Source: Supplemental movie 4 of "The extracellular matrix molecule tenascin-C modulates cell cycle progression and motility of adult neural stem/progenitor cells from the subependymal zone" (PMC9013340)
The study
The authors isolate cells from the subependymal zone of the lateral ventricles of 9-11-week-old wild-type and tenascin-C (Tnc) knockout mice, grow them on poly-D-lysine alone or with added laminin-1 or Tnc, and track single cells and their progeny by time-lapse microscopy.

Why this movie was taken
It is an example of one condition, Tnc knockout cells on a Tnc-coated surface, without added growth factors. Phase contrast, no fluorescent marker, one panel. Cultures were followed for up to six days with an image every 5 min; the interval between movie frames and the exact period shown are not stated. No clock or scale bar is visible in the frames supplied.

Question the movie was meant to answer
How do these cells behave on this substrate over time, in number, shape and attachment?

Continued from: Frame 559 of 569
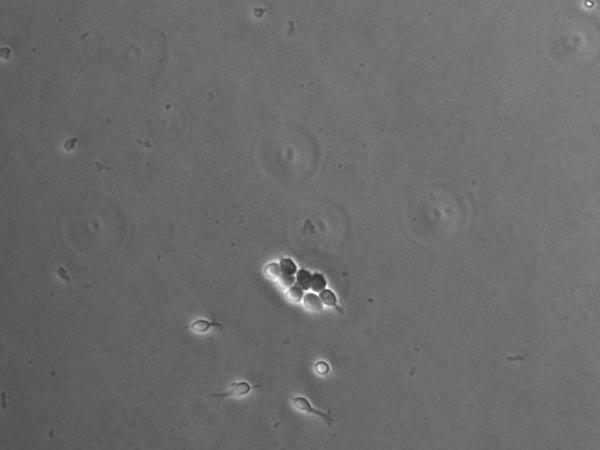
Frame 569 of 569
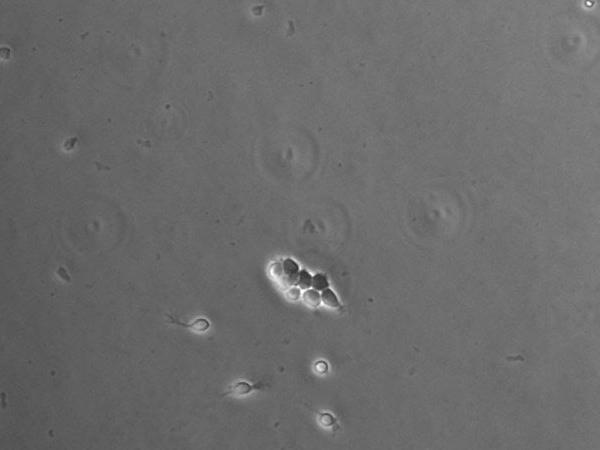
The dividing lineage probably begins a fourth round in the last two frames. One cell at the lower edge of the core becomes smaller and rounder from about frame 564; at frame 568 a bright sphere takes its place, with a second small, ring-edged body just above it in what had been a gap, much like the fresh daughters of the third round. At frame 569 the sphere remains and the other body blurs into its neighbours, so the count is eight or nine and a pale cell pushed up from below is still possible. The timing fits: 155-168 frames have passed since the third round, at or slightly beyond earlier cycles. There is thus no sign of cell-cycle exit. The outer cell, by contrast, withdraws its process, rounds, detaches by frames 562-563, re-docks by frame 566 and tapers against its sister: recoil and re-adhesion, not division.

The lone small cell reverses polarity a second time. Its process facing the other cells is gone by frame 564, and a branched one grows from the opposite side by frame 569, with little body movement yet. The former pair's partner moves nearly two body lengths farther away as its leading process shortens. The outer member remains bipolar and stalled, and the second small cell stays spherical without splitting, so weak grip remains likelier than mitosis.

Overall, one cell yields eight or nine cohesive descendants, while four non-dividing, probably neuroblast-like cells survive and disperse. Attributing this to tenascin-C requires the other conditions.

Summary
A small group of cells, presumably from the adult subependymal zone, behaves in two ways on one surface. One large cell, spread and process-bearing from the start, acts like an amplifying progenitor: it divides at frame 105, its daughters at frames 251-255, and their daughters at frames 401, 405, 406 and about 413, giving eight cells. The two cycles seen in full take about 146-150 and 147-162 frames. A fourth round probably begins at frame 568. The progeny repeatedly loosen and re-form contacts but stay together, probably because cell-cell adhesion roughly balances traction on the coating.

Four smaller cells never visibly divide. Two begin beside the large cell and two as a separate pair; they join by crawling around frames 314-319. From about frame 435 they separate one by one, with several failed attempts, and all four are single by about frame 545. Each extends branched processes, and several show bodies following in steps, probably by actomyosin and microtubule-based nuclear movement. In slices of adult tissue, stem and amplifying cells stayed put while neuroblasts moved in a saltatory way [PMC2780296], which matches this contrast, but no marker confirms identity.

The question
The movie answers partly. In number, five cells become twelve, perhaps thirteen, entirely through one lineage (frames 1, 105, 255, 430, 568), with no evident death. In shape, the dividing cells pass from process-bearing, at times spread cells (frames 1-247) to compact, cohesive ones with few processes. The small cells go from rounded to process-bearing (frames 401-569), although one ends spherical. Attachment is weak and reversible but sufficient for migration: cells dock, detach and recoil (frames 487-513), yet none visibly floats away.

The paper's three other movies, one clone each, give a limited comparison. The clone listed as wild-type on poly-D-lysine stays packed and rounds into a sphere; the one listed as knockout on poly-D-lysine scatters as single cells; the one on laminin-1 scatters with long processes. This clone stays packed like the first, with shorter processes than on laminin-1, which would fit an anti-adhesive coating of tenascin-C. Genotype and substrate still rest on file order, and one clone per condition cannot establish a cause. The frame interval is also unknown, so cycle length in hours cannot be given.

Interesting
1. Related cells divide at similar times, and by position the two sister pairs divide in turn (frames 401 and 405, then 406 and about 413). Cycle length may be inherited from the mother, or neighbours may synchronise one another. The timing is fairly certain, the cause is not. Compare sisters with unrelated neighbours across many lineages, using a FUCCI reporter and separating sisters after division.

2. The lone small cell reverses direction once with a body step (frames 513-525) and re-polarises again at the end (frames 559-569); both times the new process grows before the body moves. Without a visible guiding cue, polarity may switch internally, or unseen gradients may steer it. The switches are clear; the mechanism is a guess. Label centrosome and actin, test uniform and patterned coatings, and stain for DCX and Iba1 to separate neuroblasts from microglia.

3. Small cells lose mutual contact while the dividing lineage keeps it. Adhesion may differ by cell type, or traction may rise as small cells mature. The contrast is clear in this one field. Stain for N-cadherin, which anchors stem cells in the adult niche and restrains their division there [PMC6581678], and for PSA-NCAM, then block cadherins or integrins during imaging.

